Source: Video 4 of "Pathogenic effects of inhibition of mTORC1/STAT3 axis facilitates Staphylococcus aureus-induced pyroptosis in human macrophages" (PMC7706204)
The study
The authors use human THP-1 monocytic cells, differentiated with PMA and polarised to M1 macrophages with IFN-γ and LPS, to ask whether mTORC1 and STAT3 signalling have a role in macrophage death, with or without Staphylococcus aureus infection.

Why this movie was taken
It is the live-imaging part of the STAT3 inhibitor experiments. Macrophages were treated with 100 μM Stattic, a selective inhibitor of STAT3 activation and dimerisation, for 1 h; no bacteria are mentioned for this movie. One representative field was filmed on a laser confocal microscope. The image is a single greyscale panel that looks like transmitted light; no fluorescent marker is stated. Blue arrows, added by the authors, point to three cells or sites of interest. No clock or scale bar is visible, and the frame interval and total duration are not stated.

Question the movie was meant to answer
How do the shape and integrity of macrophages change over time under STAT3 inhibition, if at all?

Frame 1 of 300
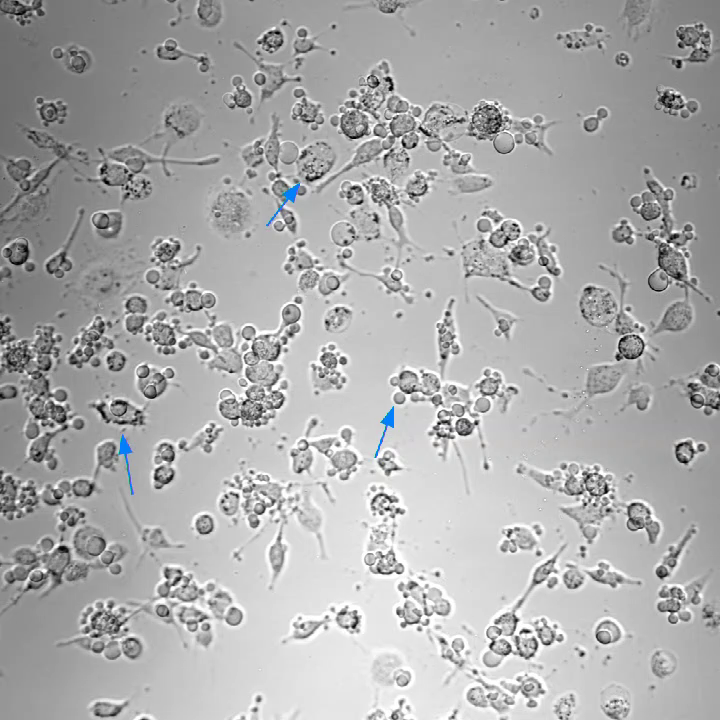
These are human THP-1 macrophages, driven by PMA to stop dividing and adhere, then pushed to the M1 state with IFN-γ and LPS. A healthy one grips the substrate through actin-rich adhesions, its cortex held to the plasma membrane and its volume kept steady by ion pumps. In such cells STAT3, once phosphorylated, dimerises through its SH2 domain and supports transcription of survival genes. Stattic blocks that step, so the experiment asks whether macrophages stay intact without it, although at 100 μM this thiol-reactive compound may also hit other targets.

The population is already badly stressed and out of step. Some cells still hold spindle bodies and long processes, so their adhesions and cytoskeleton persist. Many others have rounded up under clusters of small blebs, where membrane has come away from the cortex, as in apoptosis. Others carry one or a few large, smooth balloons, which suggests failing volume control and a lytic course. A few pale, flattened, granular cells have probably lost cytoplasm, since contrast here depends on refractive index. The arrowed cells differ too: one is large, round and granular, one sits in a blebbing cluster, and one keeps a ragged, spread edge around a round body. Without an untreated field or a clock, this damage cannot yet be attributed to Stattic.

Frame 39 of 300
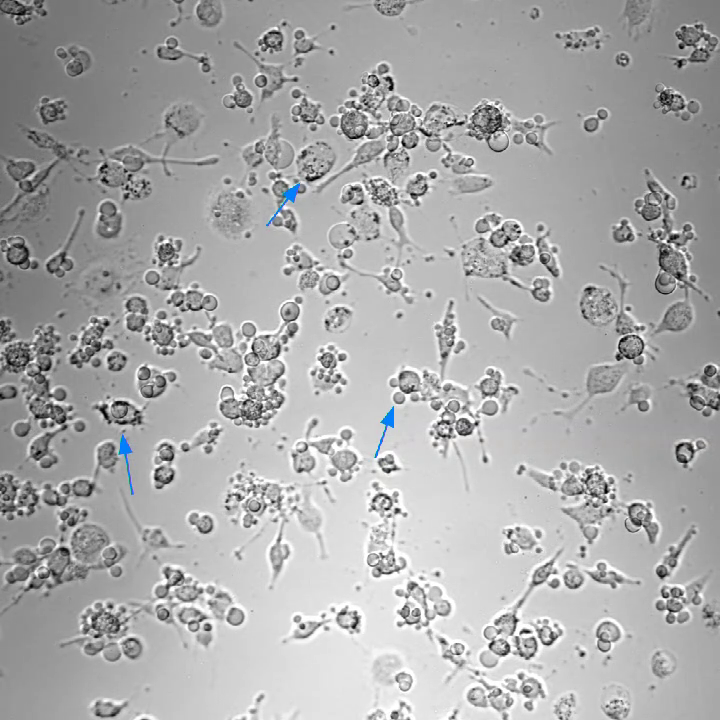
Membrane damage is still spreading to cells that had looked intact, and the new blebs mostly enlarge rather than pull back. A lone round macrophage pushes out a single smooth bleb that keeps growing, and a spindle cell below a blebbing cluster bulges from its side while still anchored by its processes. Normally actin and myosin reassemble under a bleb and retract it. Persistent growth suggests that this repair is failing, or that water entry is outpacing it, perhaps because ion pumps are losing ATP.

One blister in that same cluster also swells steadily. At the lower left, a rounded cell loses the distinct blister lying on it within the first few frames and becomes broader, flatter and granular. Body and blister have probably become one compartment, with swelling and some loss of dense cytoplasm, although rupture itself is not visible.

The arrowed cells change less. The large granular one holds its shape, and the ragged one keeps its attachments. Next to the arrowed bleb, a neighbouring body turns paler, perhaps by leaking. Small blebs and ballooning therefore coexist. In LPS-primed macrophages pyroptosis, in which gasdermin D pores let water in, is also a candidate: it can produce blebs and balloons even with myosin II inhibited (PMC6294780). Morphology alone cannot separate it from apoptosis with secondary lysis or from primary necrosis.

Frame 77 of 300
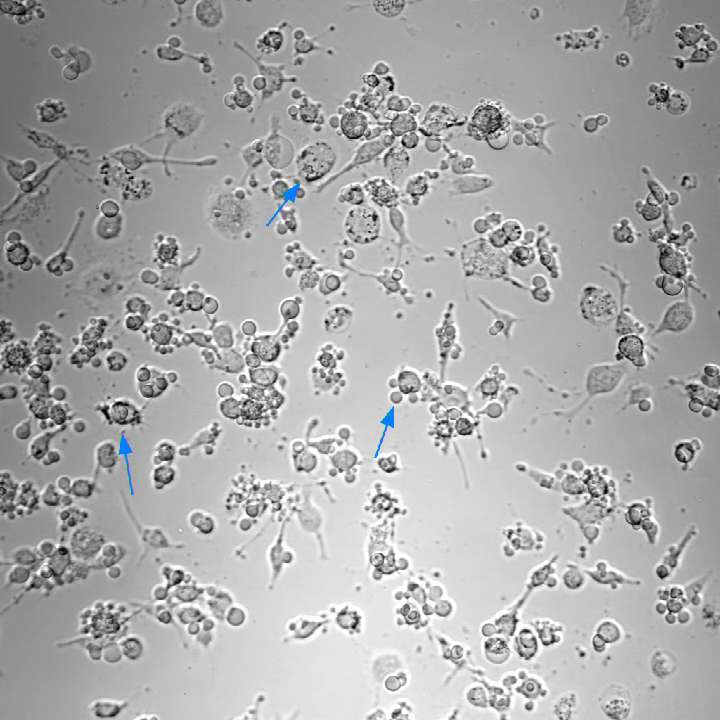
Several macrophages are moving from ballooning to a later, probably lytic stage in which the dense body and its balloon become one swollen, granular sphere. This occurs in a pair of bodies below the upper arrowed cell, where the separate balloon disappears abruptly and dark granules spread through a rounder outline. Those granules then change position from frame to frame, as organelles would if no cytoskeleton held them. A balloon next to that arrowed cell also becomes granular, and in a cluster at the lower right a clear blister comes to surround much of a granular body. Water probably keeps entering while the internal scaffold gives way.

A previously compact cell on the left instead loses its round outline and becomes a loose granular patch, consistent with membrane collapse, though dye entry would be needed to prove rupture.

The arrowed cells remain nearly unchanged. The large granular one resembles the new sphere in outline, but its granules stay in place, so its interior is probably still held together and it has not reached the same stage. Many blebbed neighbours also hold their shape, so death remains asynchronous.

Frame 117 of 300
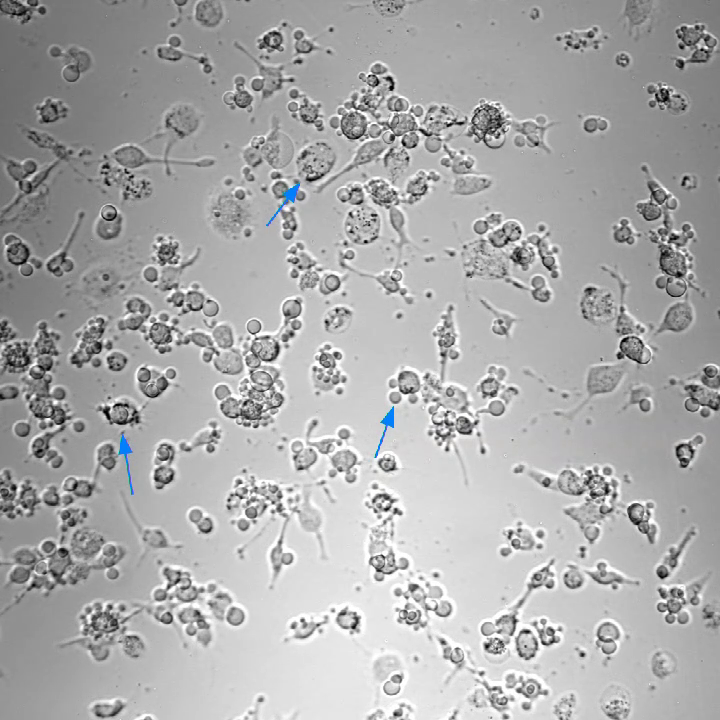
Swollen macrophages are now probably rupturing, which gives this movie its strongest evidence so far for a lytic end. Beside a blebbing cluster at the lower left, a granular body and the clear balloon next to it fuse in a single step into one larger, taut sphere. The sphere holds for about twenty frames, then within a few more it loses its outline, small dark granules appear at its edge, and a smaller, irregular granular remnant is left. The sphere thus forms by body and balloon joining rather than by slow inflation, and the merged membrane fails later, probably because it has little cortical support. Organelles and cytoskeletal debris would stay behind while soluble cytoplasm escapes; a dye would be needed to confirm that leak.

The lower-right blister around a granular body takes a quieter course: it fades to a faint ring without shrinking, as if its protein leaked out through an envelope that stays largely whole.

Other cells remain at earlier stages: a small rounded pair opens into a body with a distinct bleb, and a round cell on the right carries a new clear bulge. The arrowed cells barely change, so swelling does not lead to collapse on a common schedule. The sequence still cannot distinguish pyroptosis, primary necrosis and lysis after apoptosis.

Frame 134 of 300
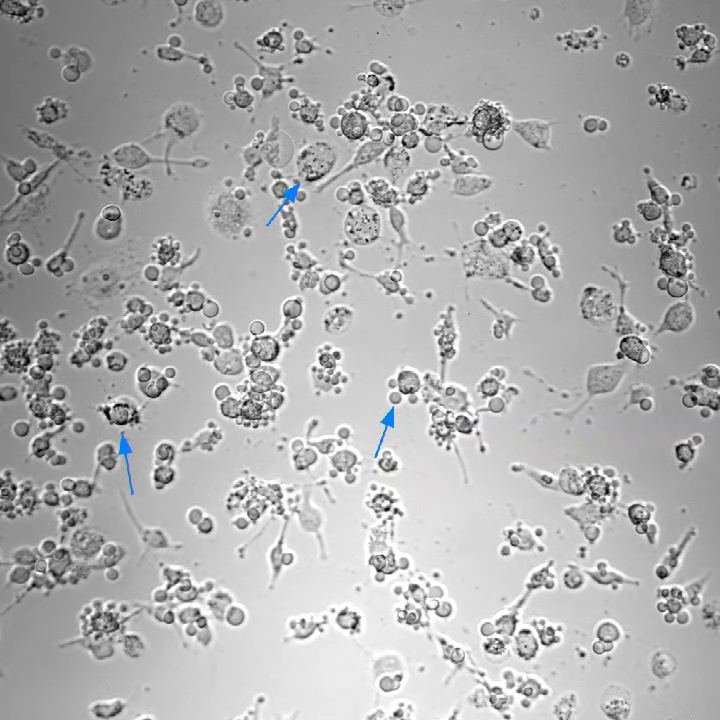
Most macrophages hold their shape over this interval, but one beside the large blebbing body at the upper right changes course. It was a narrow, angular cell studded with blebs; in two quick steps its body first rounds into the blebs and then becomes a broader, smooth, pale triangle, still anchored at its corners. Its blebs were probably absorbed as water entered and the whole surface swelled, with the paleness reflecting diluted or leaking cytoplasm. Bleb retraction and respreading would also smooth the outline, although the loss of density makes recovery less likely. This shows that a small-bleb stage need not end in detached fragments.

New bulging also continues: a rounded macrophage at the lower right, which already carried a balloon, gains another small bleb late in the interval. Near the bottom, a round blister beside a pale, flattened cell develops a second lobe.

The three arrowed cells change little, although the rim over the ragged one begins to lift slightly. The granules in the upper one still keep their places, unlike those jostling in the merged sphere nearby, so its interior is probably not yet fluid. Shape alone cannot show whether any of the three membranes is sealed.

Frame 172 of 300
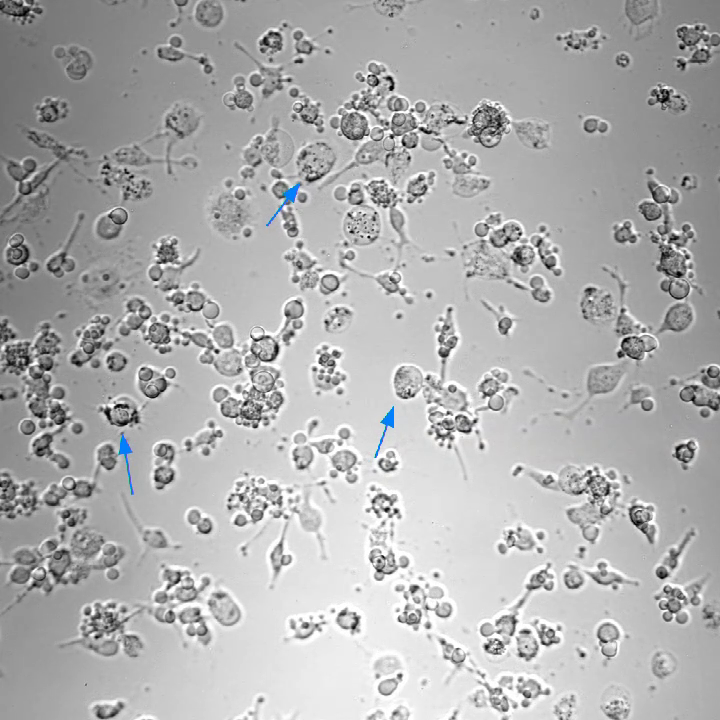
The central arrowed macrophage now swells. Its compact body first enlarges, taking in smaller blebs while one attached bleb stays distinct; the body then broadens into that bleb, leaving one larger, paler, granular oval. Water entry into a cell whose cortex no longer holds its shape would let bleb and body merge this way. Active bleb retraction would not explain the larger body. A balloon and its neighbouring body at the lower left likewise become one smooth oval around a granular core, repeating the earlier sequence.

The ragged arrowed cell is also starting to fail. A thin, clear cap rises slowly between its dark granular layer and the outer rim, as if membrane were peeling off the cortex and fluid filling the gap, while its attachments stay in place.

Some membranes probably now leak without collapsing. A bleb in the left-central cluster, until recently dense, becomes a clear ring at nearly the same size, as if soluble protein had escaped, though a focus shift could contribute. The pale triangular cell at the upper right rounds out on its free side and turns more granular, which makes recovery less likely. The upper arrowed cell remains essentially unchanged.

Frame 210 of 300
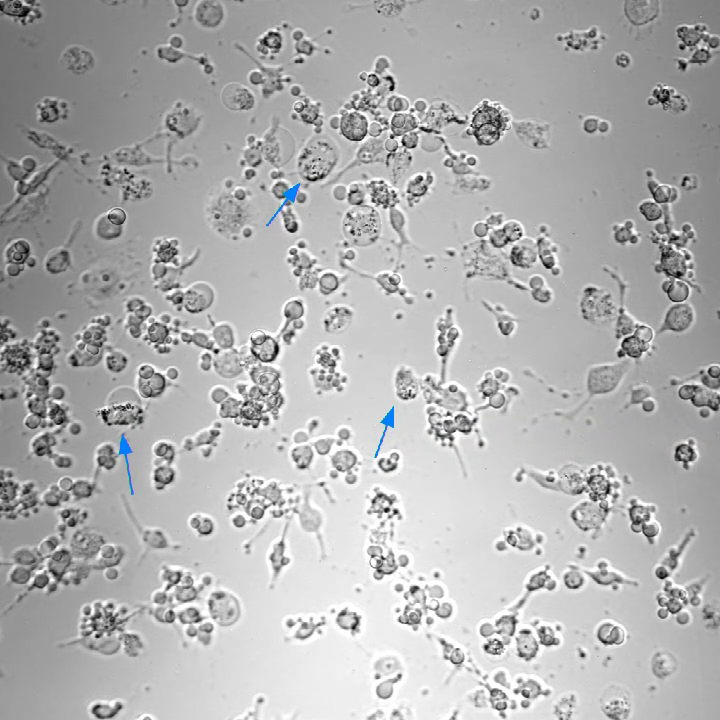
All three arrowed macrophages are now losing integrity, and the central one has probably ruptured. Its swollen oval briefly raises a clear dome, then is replaced by a smaller, irregular granular remnant, the same swelling and collapse seen earlier in other cells, and it does not refill.

The clear cap on the ragged cell grows, its body broadens, and by the end a large clear dome stands over a flattened granular layer. Its membrane has probably detached from the cortex and filled with water, while organelles and cytoskeleton stay bound to the substrate-facing remnant. The upper granular cell gains a thin, clear margin, and its granules, until now fixed, begin to move freely; frame-to-frame change inside it rises about fivefold. Its internal scaffold has probably given way while the envelope still holds.

Elsewhere, a left-sided macrophage and its balloon merge into a granular body with a clear crescent, and a cluster near the upper arrowed cell becomes one sphere. A blebbed cell toward the upper left completes the whole course within this interval: its blebs merge into one sphere, which then collapses in a single step to a granular remnant. Delayed membrane failure is thus widespread, but its trigger remains unresolved.

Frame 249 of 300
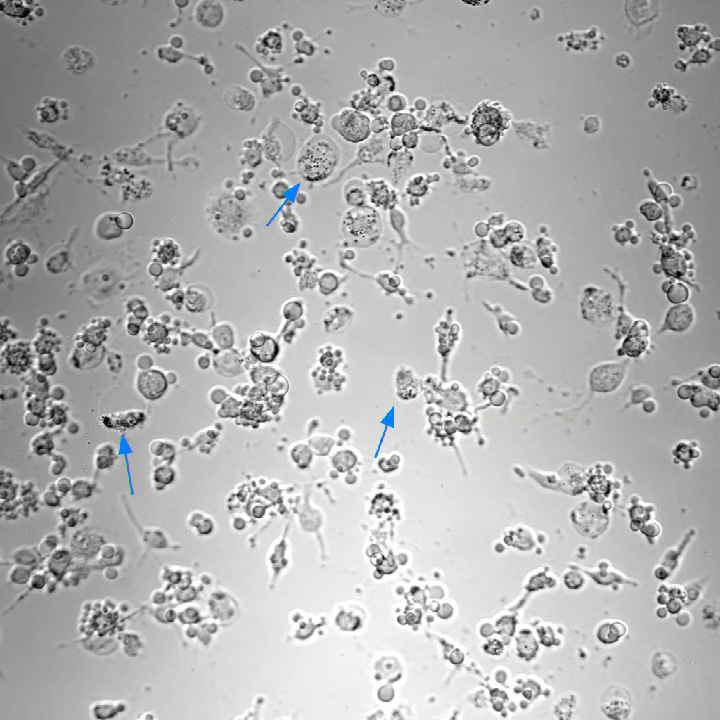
Macrophages continue to rupture, and one visibly releases part of its contents. A small rounded cell beside a left-hand cluster shrinks to a ragged remnant in a single step as dark granules appear just outside it, then scatter. These are probably organelles or debris expelled through a torn membrane, stronger evidence for lysis than collapse alone. The smooth oval at the lower left takes a slower course: its rim fades around a granular core that stays in place, which fits gradual leakage better than a burst.

The ragged arrowed cell shows a different kind of failure: its dome expands but its outline becomes very faint, while the granular layer beneath compacts. Its contents have probably been diluted or have leaked out, leaving a thin membrane envelope. The upper arrowed cell becomes rounder, and its granules now jostle throughout it, as expected once the cytoskeleton no longer confines them; the central remnant stays collapsed.

Meanwhile, the cell beside the dome swells into a rounder body as its blebs merge, a pale cell in a right-hand cluster rounds out, and a large clear blister rises from the left-central cluster. New cells thus keep entering the lytic sequence while earlier ones finish it.

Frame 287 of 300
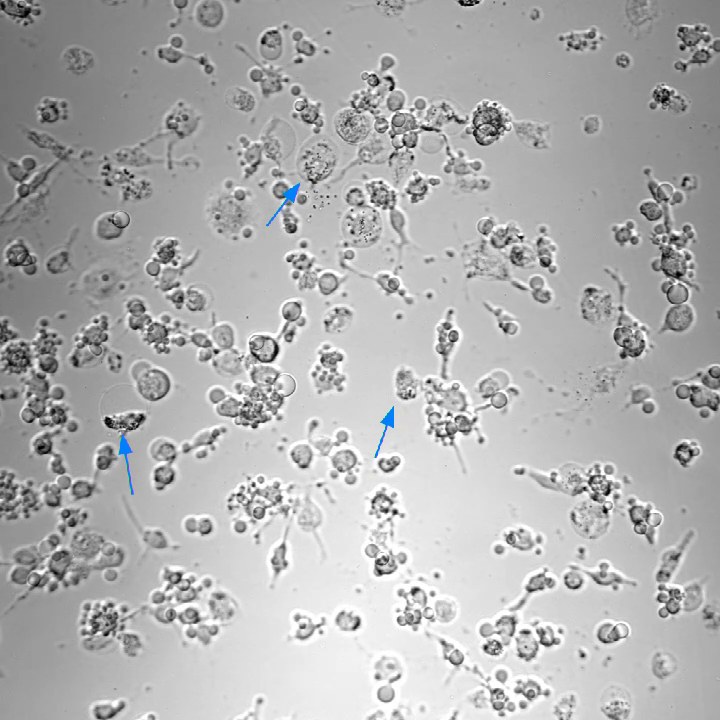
Macrophages are still lysing, and two more now spill dark granules. The upper arrowed cell holds its swollen form, with granules moving freely inside, for most of the interval; then granules appear just below it and scatter while its round outline largely remains. This suggests a local tear that lets organelles or debris out without collapsing the whole envelope. The granules' source is inferred from where they appear, but similar ones were already loose inside the cell, so breakdown of the interior came before the spill.

A smooth, tapered macrophage on the right ends more completely. It rounds a little and its granules become mobile while its outline is still whole; then it pales, granules appear beside it, and within a few frames it loses its body, leaving a faint granular patch where it was attached. Until then it had shown little blebbing, so extensive blebbing is not required before lysis.

The ragged arrowed cell keeps its faint dome, probably already depleted of protein, and the central remnant does not recover. Near the top, a blebbing cell becomes a smooth oval with its granules packed at one end, so new cells still enter the swelling stage. Whether STAT3 loss or another effect of Stattic triggers this remains untested here.

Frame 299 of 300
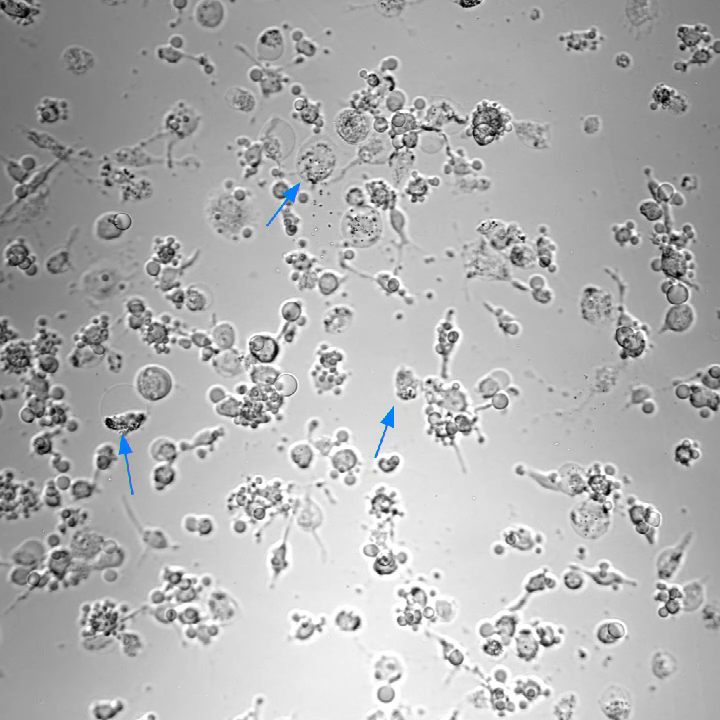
Macrophages are still entering and finishing the lytic sequence as the movie ends. The body beside the ragged arrowed cell's dome holds a separate bleb for several frames; then their junction widens and the two quickly become one smooth sphere around a granular core. Probably the constricting cortex at the bleb neck gave way, letting pressure and membrane equalise; active retraction is less likely, since the cell stays round and swollen. The oval that formed near the top grows a little larger and paler, its dark granules still gathered at one end. In a right-hand cluster, a round, partly clear blister that has taken in dark material collapses in a single step to a low granular remnant, an abrupt loss of volume that fits rupture.

The three arrowed cells keep their end states: a faint dome, a collapsed remnant and a swollen envelope whose granules still move. Granules outside the upper one, and around the tapered cell's remnant, thin out as they drift away.

Overall, these macrophages lose integrity asynchronously through blebbing, swelling and probable rupture, with no clear recovery. The movie alone cannot assign this to STAT3 inhibition, or separate pyroptosis, primary necrosis and lysis after apoptosis.

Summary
M1-polarised THP-1 macrophages keep their shape by holding the membrane to a contractile actin cortex and by pumping ions to limit water entry. Here both controls appear to fail, cell by cell. Only frame numbers give the timing. At frame 1 many cells are already blebbed or ballooned, though some keep spindle bodies and processes. By frame 77 several bodies and balloons have merged into swollen granular spheres, and granules inside at least one begin to move freely, probably because the cytoskeleton no longer holds them. One sphere forms at frame 82 and collapses by about 109. The central arrowed cell follows the same route: a body with blebs until about 150, a single oval by 172 and a shrunken remnant by 190. The ragged arrowed cell lifts a clear cap from about 134, raises a dome by 210 and is a faint envelope by 249. In the upper one, granules start moving around 190 and spill out at about 277. A tapered cell, intact at 249, lyses at about 282. Many blebbed clusters change little.

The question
The movie answers this partly. It shows clearly that macrophages lose shape and integrity in Stattic: compare the arrowed cells at frames 1, 172, 249 and 299. They bleb, balloon and swell, and some then collapse (109, 190, 207, 299) or spill granules (219, 277, 282), with no clear recovery. Rupture is inferred, because no dye reports membrane permeability. Damage is present at frame 1 and no untreated field is shown. The study's other Stattic movie does start with mostly spread cells that round up and lyse, and its control and vehicle stills show spread cells, so the treatment is a likely cause. That does not single out STAT3, because Stattic has STAT3-independent effects (PMC7948742). The authors interpret the death as pyroptosis. Swelling and ballooning in LPS-primed cells fit that, but this movie cannot separate it from primary necrosis or lysis after apoptosis, and one field gives no death rate.

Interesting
1. Some membranes seem to empty without bursting. A dense bleb clears at nearly constant size (117 to 172), a blister fades to a ring (97 to 134), and the ragged cell's faint dome persists from 249 to 299. In other macrophages NINJ1 drives final rupture, and without it pyroptotic cells stay ballooned (PMC9754625), so such ghosts might lack its activity. Confidence: moderate for leakage, low for NINJ1. Test: dyes and dextrans of graded size, LDH release, NINJ1 knockdown.

2. Blebs fuse with their bodies before collapse (82, 172), and granules become mobile before they spill (upper arrowed and tapered cells). Cytoskeletal breakdown may therefore precede the final tear; in mouse macrophage pyroptosis, death and lysis are separable steps (PMC5682879). Confidence: fairly high for the order in these cells, low for the cause. Test: live actin and membrane markers with an ATP reporter, and osmotic protectants to block swelling.

3. The tapered cell lyses with little blebbing, while heavily blebbed neighbours persist. This could reflect different death programmes, or different stages of one. Confidence: high for the difference, low for the explanation. Test: caspase-1, caspase-3/7 and permeability reporters in the same cells, caspase, RIPK1 and gasdermin D inhibitors, and STAT3 knockdown beside Stattic.

